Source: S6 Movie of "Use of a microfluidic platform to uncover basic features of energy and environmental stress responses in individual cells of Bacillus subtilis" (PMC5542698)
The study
The authors grow Bacillus subtilis in narrow side channels of a microfluidic device, under constantly flowing medium, and follow single-cell lineages before and during exposure to energy or environmental stressors that act through the general stress sigma factor σB.

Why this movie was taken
It tests mycophenolic acid (MPA, 60 µg/ml), an inhibitor of GTP synthesis used as an energy stressor in an earlier study. Strain MTC1801 is called wild type (intact σB pathway) but is immotile (hag A233V) and lacks the blue-light sensor YtvA. Only the GFP channel is shown, in grey: the PrsbV-mNeonGreen reporter of σB activity. Representative lineages are shown in side channels, mother cells at the bottom, feeding/waste channel at the top. Images are 10 min apart at about 37°C; the clock shows hours:minutes, from 00:00 to 25:40. The MPA label appears when the drug is introduced. No scale bar.

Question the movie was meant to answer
Does reporter brightness in individual cells change after MPA is introduced, and if so, when, for how long, and how similarly across lineages?

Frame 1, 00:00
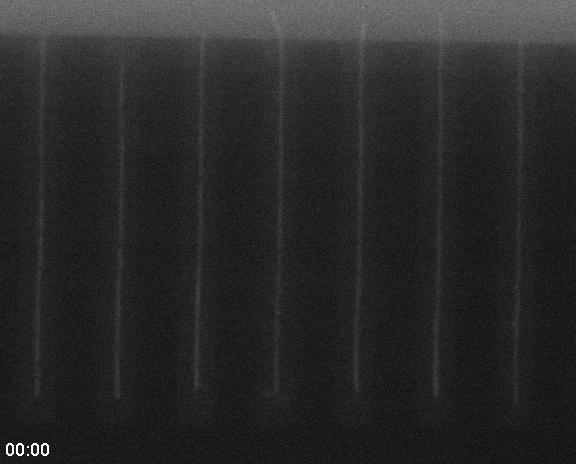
Each of the seven side channels holds a file of *B. subtilis* descended from the mother cell at its closed end. As the cells grow and divide, they push their progeny toward the feeding channel, where flow removes them. The hag mutation keeps cells from swimming out, and loss of YtvA prevents the imaging light from triggering σB through that sensor.

From other work, in unstressed cells the kinase RsbW holds σB inactive and keeps its antagonist RsbV phosphorylated. Energy stress acts through the RsbQP phosphatase and environmental stress through the stressosome and RsbU; either route dephosphorylates RsbV, which then captures RsbW and frees σB. Because σB drives its own operon from PrsbV, mNeonGreen reports both its activity and its positive feedback. The experiment asks whether MPA, which blocks IMP dehydrogenase and so lowers GTP, engages this switch.

No MPA label is present, and σB is at or near its resting level: every lineage is faint and fairly even from mother cell to channel mouth, with no bright cell standing out. This dim signal could be basal promoter activity, autofluorescence or both. The brighter feeding channel probably reflects fluorescent medium rather than reporter. Growth cannot be judged from one frame, and cell boundaries are unresolved.

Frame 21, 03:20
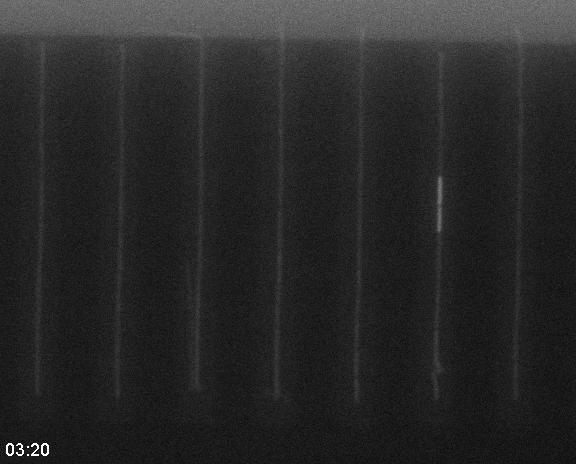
Without any MPA label, one small group of cells in the sixth lineage turns on σB spontaneously. Its PrsbV-mNeonGreen signal stands out by 02:50, climbs to about four and a half times the resting level by 03:10 and holds there at 03:20. A faint gap now divides the segment, suggesting at least two related cells that share the activated state.

These cells are hardly growing while their relatives race. The bright pair lengthens by only about a third in 30 minutes, whereas the file below it lengthens about 2.5-fold, a doubling time near 22 minutes, and pushes the pair from the inner quarter of the channel to its middle. The steady exponential motion favours growth over sliding. Slow elongation would help the pair keep its reporter undiluted, but brightening this fast also needs new synthesis or maturation. Whether σB slowed these cells, or a slow or damaged cell switched σB on, cannot be told.

Cells on both sides stay dim in the same medium, which argues against a channel-wide stress. Chance release of σB from RsbW, amplified by feedback at PrsbV, could explain this, but which phosphatase pathway acted, if either, is unknown. The mother and the other six lineages end near baseline, so rare isolated activation belongs to the control against which MPA must be judged.

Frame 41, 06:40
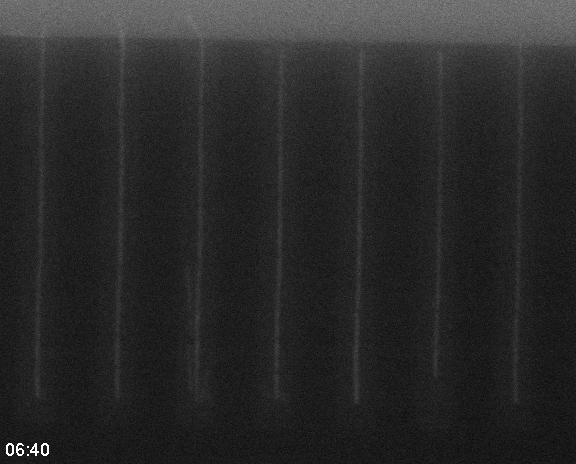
A second lineage shows a complete spontaneous σB pulse, still with no MPA label. The second lineage's mother end brightens from about 04:00, peaks at 05:00 at roughly four times the resting level, falls by half by 05:30 and is nearly back to baseline at 06:10. The mother end stays in place, so this loss of signal is not washout. The total reporter in the bright stretch stays almost constant from 05:10 to 05:40 while growth spreads it outward, so new synthesis has nearly stopped and the fall is mostly dilution among descendants. RsbW has probably recaptured σB, ending PrsbV feedback after about an hour.

The sixth lineage's bright pair reaches the channel mouth at 03:40, still fully bright, and is gone at 03:50: growth below expelled it, so its shutoff was never seen. Unstressed pulses thus remain brief and unsynchronized between lineages.

The files are not always packed. The first lineage's closed end is briefly empty at 04:20, a gap opens partway along the same file at 05:00 and closes by 05:20, and at 06:10 the inner quarter or so of the sixth channel is vacant, with the file extending most of the way back by 06:40. A gap between intact cells favours sliding in the first lineage; in the sixth, lysis is also possible, so its innermost cell may no longer be the original mother.

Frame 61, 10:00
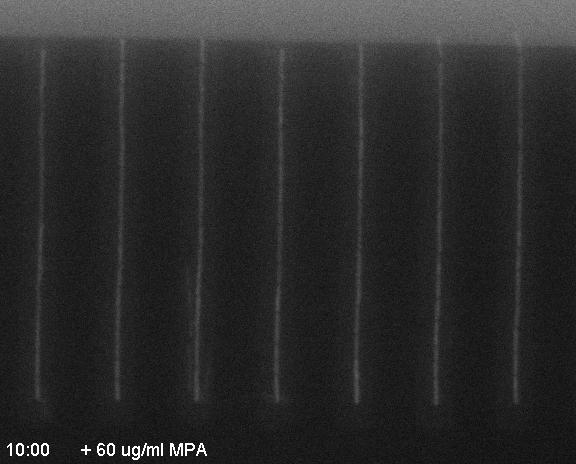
The lineages respond together soon after MPA arrives. The drug label appears at 09:00; cells first creep above baseline at 09:30, and by 10:00 PrsbV-mNeonGreen is about 60% brighter in all seven lineages, from mother cells to channel mouths. Unlike the isolated spontaneous pulses, this rise is shared and nearly equal between lineages. The feeding channel brightens by less than a tenth, which argues against an illumination change. Slightly brighter stretches, as at the fifth lineage's mother end, suggest cells differ in degree.

Growth seems to be slowing at the same time. Where faint features can be followed, the files' outward motion implies doubling in about 30 minutes by now, against roughly 22–25 minutes in the clearest stretches before the drug. Less dilution would let a stable reporter build up, but this much slowing could explain only part of so quick a rise. Probably, GTP depletion has begun to disturb energy balance, letting RsbQP dephosphorylate RsbV and release some σB, with reporter synthesis and maturation contributing to the lag.

Before the drug, cells refill the sixth lineage's closed end by 06:50, consistent with growth or sliding. The first lineage's mother end brightens weakly at 08:20 and is dim again by 08:50, perhaps another small spontaneous pulse.

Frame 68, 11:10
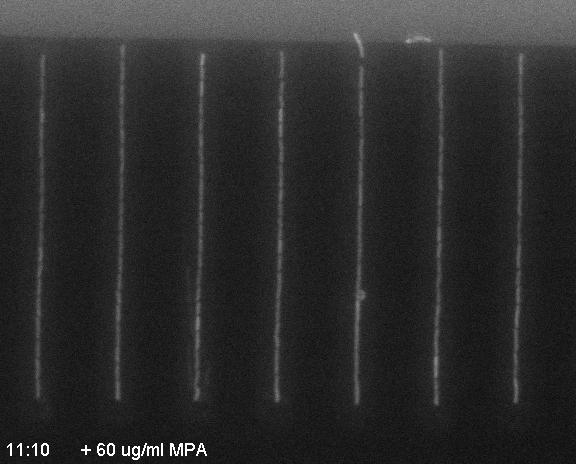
The cells are now actively making σB-dependent reporter, and the shared response to MPA is strengthening. PrsbV-mNeonGreen rises steadily in all seven lineages to about 2.7 times its pre-drug level, without pulsing back to baseline. Growth continues but more slowly: in the fifth lineage, a small bulge that appears by 10:40 is carried outward in increasing steps, and the files as a whole now imply doubling in about 37 minutes, against 22–25 minutes in the clearest pre-drug stretches. That slowing alone could raise a stable reporter by at most about 1.6-fold, so the cells must also be making more of it. Moderate GTP loss has probably slowed growth and shifted the RsbV–RsbW balance without stopping protein synthesis.

Individual cells differ in degree. One short segment near the sixth lineage's mother stands out from 10:50 and moves outward, perhaps a stochastic pulse on top of the common response. Darker gaps between cells are clearer, probably because the cells are brighter. The bulge may be a local wall defect or a deformed cell; its cause is unknown.

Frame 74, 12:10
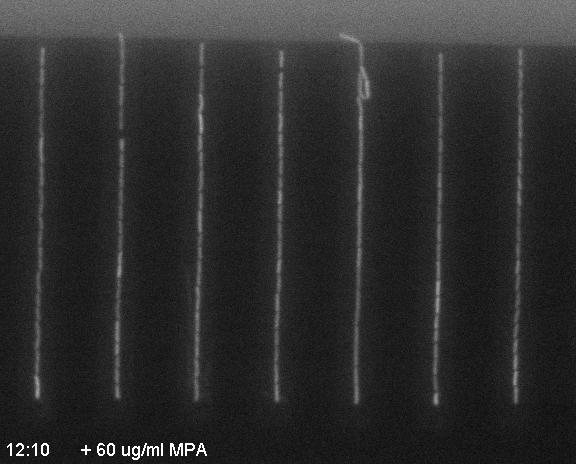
The cells keep σB switched on while still growing, so MPA is producing a sustained response rather than a brief pulse. PrsbV-mNeonGreen brightens by a further quarter or so in all seven lineages, to about 3.5 times the pre-drug level, though the climb is slowing. In the fifth lineage the bulge moves outward by about 19% of its distance from the mother every 10 minutes, roughly tripling that distance. This steady exponential motion favours growth over sliding and implies doubling in about 38 minutes; the files together give about 40. Growth is therefore well below its pre-drug pace, which helps reporter accumulate, but a rise this large against the remaining dilution still requires extra synthesis. GTP is probably lowered but sufficient for transcription and translation.

Cells differ around this shared level. The first lineage's mother brightens clearly by 11:50 and remains bright, while the sixth lineage's bright segment stays bright as growth carries it outward. Relatives probably inherit reporter and perhaps an activated RsbV–RsbW balance.

The earlier bulge now looks like a bent cell or short chain: it opens into a hollow loop that lengthens as it travels. Growth pressure probably buckled it out of file, so it is unlikely to be a σB effect.

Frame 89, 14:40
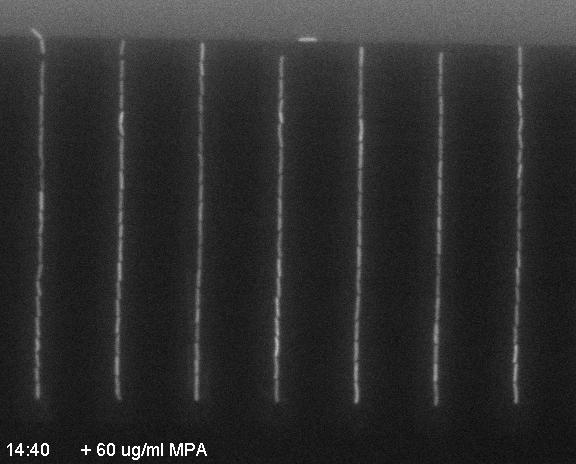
The cells sustain their σB activity, and more than five and a half hours after MPA arrived there is no sign of adaptation. PrsbV-mNeonGreen creeps up another 16% or so on average, in six of the seven lineages, to about four times the pre-drug level; the third lineage stays level. Growth has slowed a little further: in the second lineage, a bright segment in the inner third at 12:40 is carried nearly to the mouth by 13:50, and the files together double in about 45 minutes, roughly half the pre-drug pace. Halved dilution could account for about a twofold rise, so the rest needs more synthesis, probably with RsbV dephosphorylation partly outpacing RsbW's kinase activity.

Brighter spells remain local and unsynchronized. One begins near the fourth lineage's mother around 13:20. The first lineage's mother end stays bright until then, but at 13:50 its closed end is empty; cells refill it by 14:20. Lysis or sliding could explain this, so that mother's shutoff went unseen.

The fifth lineage extrudes a long unbroken strand at 13:20, probably an unseparated chain or filament. This could explain the earlier buckling. Since only one lineage does so, MPA is an unlikely cause.

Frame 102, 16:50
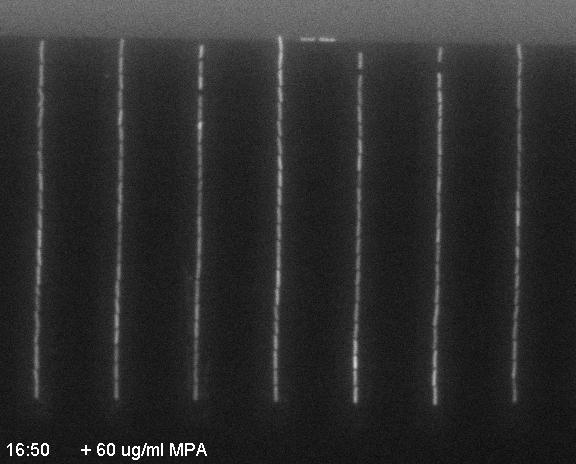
The cells reach their highest shared σB reporter level nearly eight hours after MPA arrived. Mean PrsbV-mNeonGreen creeps up to about 4.3 times the pre-drug baseline at 16:10 and has eased only slightly by 16:50, so prolonged exposure has produced neither clear adaptation nor a second sharp response.

Brighter spells continue on top of this level, each on its own schedule. The fourth lineage's bright cells stay at about twice the shared level from 15:00 to past 16:00, moving outward about 2.3-fold in their distance from the closed end between 14:40 and 15:40, and blend back toward their neighbours only after about 16:30. Their spreading fits reporter dilution among descendants as excess σB activity subsides. The fifth lineage's mother end brightens by 16:10, and by 16:50 the brightest cells lie just outward of it. Local fluctuations in the RsbV–RsbW balance probably drive these spells.

That outward motion implies doubling in about 50 minutes. A cell lodged beside the feeding channel gives independent evidence: it lengthens and then shortens or splits near 15:20, 16:10 and 16:50, one sister being swept off each time, so it divides about every 45 minutes. Cells are thus dividing as well as elongating under the drug. The second lineage's closed end is vacant from 15:50 to 16:30, then refilled, by lysis or sliding.

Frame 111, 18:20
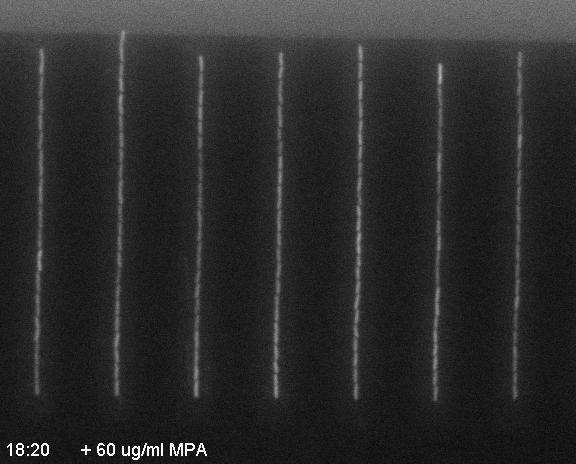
The cells keep σB active more than nine hours after MPA arrived, but the shared level is easing. PrsbV-mNeonGreen drops about a tenth on average between 16:50 and 18:20, in all seven lineages except the fifth, which carries its own bright cells, and remains nearly four times the pre-drug baseline. The drop is too small and incomplete to call adaptation; it may reflect a slow drift in σB activity or in how fast reporter is made.

The fifth lineage now completes its brighter spell. Its bright cells travel outward from near the mother, about 2.5-fold farther from the closed end between 16:50 and 18:00, and largely blend with their neighbours by 18:20. The cells that replace them near the mother sit at the shared level, so the excess σB activity has subsided there while the MPA-driven component persists. Probably RsbW regains balance with RsbV locally, and growth dilutes the surplus reporter. A weaker bright segment in the first lineage, clear by 17:50, is also carried outward, again on its own schedule.

This motion implies doubling in roughly 50 minutes, close to recent estimates. Regular gaps still separate short cells along the files, so division continues too, and GTP loss has not visibly caused filamentation.

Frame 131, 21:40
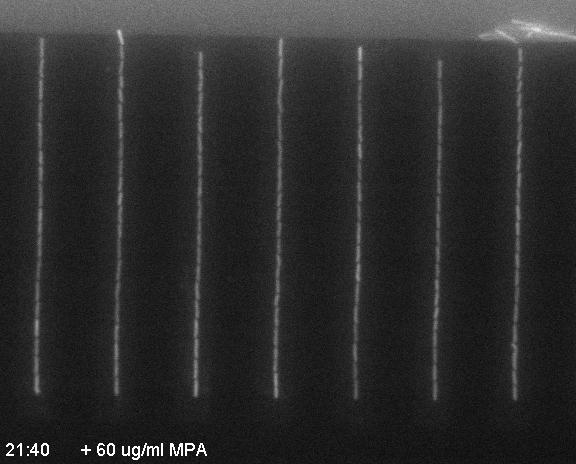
The cells still hold σB activity more than twelve and a half hours after MPA arrived, at a slightly lower plateau. PrsbV-mNeonGreen slips a further 7% by 19:50, then stays level to 21:40 at about 3.5 times the pre-drug baseline, with the lineages close together. The shared decline has therefore stopped far above rest: at most a partial relaxation, not a return.

The third lineage has its own brighter spell: its mother end stands out at 18:50, growth carries the bright cells outward, and by 21:10 they largely blend with their neighbours. A gap that opens just below them by 19:40 moves about 1.6-fold farther from the mother between 20:00 and 20:30, implying doubling in about 45 minutes; the files together give about 50, so growth has not visibly slowed further. A lysed or dim cell, or simple separation, could explain the gap.

The seventh lineage's innermost cell lies crosswise at 20:00 and is back in file by 20:30, probably turned by crowding. By 21:10, elongated cells or chains lodge beside its mouth; they may be its progeny or arrivals from elsewhere. Bright medium and overlap prevent reading their brightness as extra σB activity.

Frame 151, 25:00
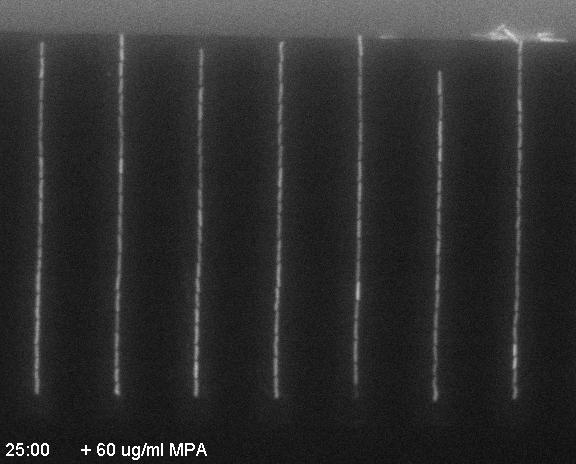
The cells edge σB reporter upward again sixteen hours after MPA arrived. After holding near 3.5 times baseline to about 23:10, PrsbV-mNeonGreen rises some 13% on average by 25:00, in all seven lineages to differing degrees, while the medium's brightness does not change. The level stays within the range seen earlier under the drug, so this looks like slow drift rather than escalation, and slightly slower growth could contribute by diluting reporter less.

Brighter spells keep arising independently. In the sixth lineage, bright cells stand out near the mother by 22:50 and lengthen into a string of descendants that growth carries roughly threefold farther from the closed end between 23:20 and 25:00. The fifth and seventh lineages have newer bright segments at 24:30 that also move outward. Local swings in RsbV–RsbW balance probably still ride on the MPA-driven level. The sixth lineage's motion implies doubling in just under an hour, so growth persists.

The fourth lineage's innermost cell is kinked at 23:20 and straight by 23:50, probably from crowding. At the fifth's closed end, a curled innermost cell is bright at 24:40 but a faint ghost in the same place at 24:50 and 25:00. Losing its reporter within 10 minutes without moving away points to lysis.

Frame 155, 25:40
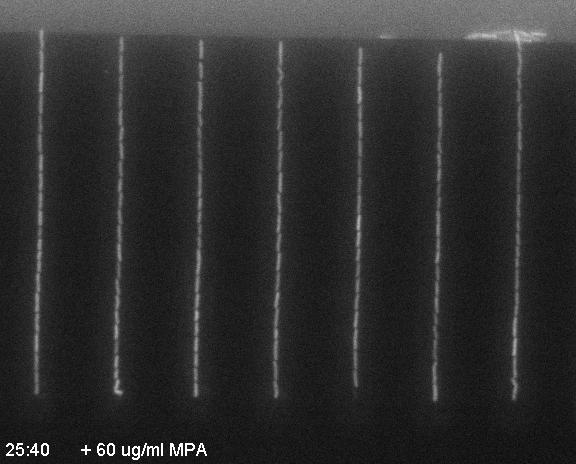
The cells still hold σB activity when the movie ends, more than sixteen and a half hours after MPA arrived. All seven lineages keep PrsbV-mNeonGreen near four times the pre-drug baseline, from mother cells to mouths. The answer is therefore a nearly synchronous rise, visible 30–40 minutes after the drug and mostly complete in three hours, then a plateau that drifts by less than a fifth without returning to rest, overlaid by local, unsynchronized brighter spells.

The fifth lineage's bright segment moves about 1.7-fold farther from the innermost intact cell in 40 minutes, implying doubling in just under an hour, and the files together agree. Cells thus grow at less than half the pace of the clearest pre-drug stretches but still replace diluted reporter. The seventh lineage's bright cells near the mother lengthen and spread, while the sixth's bright string is no longer distinct, probably carried out.

The second lineage's innermost cell gradually bends crosswise, probably from crowding. At the fifth's closed end, the ghost keeps fading in place and its neighbours barely fill the space, as expected if that cell lysed. A GTP-driven shift through RsbQP remains an inference; this movie includes neither mutants nor drug washout.

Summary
Each channel holds a *B. subtilis* lineage whose growth pushes progeny from the mother toward the outlet. From other work, RsbW restrains σB until dephosphorylated RsbV captures RsbW; σB then drives PrsbV, amplifying its own release. PrsbV-mNeonGreen reports this.

Before MPA, most cells stay near baseline (00:00), but σB switches on briefly and locally in the sixth lineage (02:50–03:40, when the bright cells are pushed out) and in the second lineage's mother end (peak 05:00, down by 06:10), each reaching four to five times baseline. Files there double in about 22–25 minutes where they can be followed. MPA arrives at 09:00. All seven lineages creep up from 09:30, reach 1.6 times baseline at 10:00, 2.7 times at 11:10 and 3.5 times at 12:10, peak near 4.3 times at 16:10, settle to about 3.5 times from 19:50 to 23:10 and end near 4 times. Growth slows as this happens, to doubling in about 37 minutes by 11:00 and 45–60 minutes later. Halved dilution could explain about a twofold rise in a stable reporter; the rest needs more synthesis. Local brighter spells continue on their own schedules. Probably, partial GTP loss slows growth and shifts the RsbV–RsbW balance through RsbQP, while leaving enough GTP for protein synthesis.

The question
Yes: reporter brightness rises after MPA. The increase is first detectable 30–40 minutes after the label, clear at 10:00, and mostly complete by about 12:10. It lasts until the movie ends, more than sixteen and a half hours after MPA arrives. The plateau drifts by less than a fifth and never returns toward rest. All seven lineages rise nearly together, with means usually within about 10% of each other and local excursions up to about twice the shared level.

Companion movies sharpen this. DMSO vehicle gives no comparable rise, whereas 40 µM CCCP gives a pulse of about threefold that is back near baseline in roughly three hours. Other work describes energy stress as causing persistent, random, roughly hour-long σB pulses in individual cells (PMC10431680); here the main response is instead shared and continuous.

The movie answers timing, duration and similarity between lineages clearly; compare 00:00 and 10:00 with 16:10, 19:50 and 25:40. It answers only partly for individual cells, because they leave and no second reporter corrects for growth. It cannot show reversibility, mechanism or the response of unshown lineages.

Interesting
1. Growth slows to about half while reporter rises fourfold. MPA could raise σB activity, slow dilution, or both; autofluorescence in the baseline would make the true induction larger. Confidence is high that growth continues and moderate that it slows, since few pre-drug features can be followed; it is low for the split. Measure elongation and a constitutive reporter before and during MPA alongside GTP and ATP, add guanosine, and compare *sigB*, *rsbP* and *rsbU* mutants.

2. The sixth lineage's spontaneously active pair (02:50–03:20) lengthens by a third while the file below it grows 2.5-fold. σB may restrain growth, or slow or damaged cells may trigger σB. Confidence is high for the slow growth, low for its cause, with one example. Track elongation before and during many pulses, and in cells with induced σB.

3. Bright spells persist above the plateau and spread through descendants, for example in the fourth lineage (13:20–16:30) and the sixth (22:50–25:00). Relatives may inherit only stable reporter, or also an activated RsbV–RsbW state. Confidence is high for the spells, low for inherited activity. Calculate dilution-corrected promoter activity along lineages, and break feedback by expressing *rsbV–rsbW–sigB* from an inducible promoter.

4. Files look continuous at 10:00 but clearly divided into short cells at 14:40. MPA could alter cell length or separation, but brighter reporter may simply reveal the gaps. Confidence is low. Image a membrane dye before and during MPA, including in a *sigB* mutant.

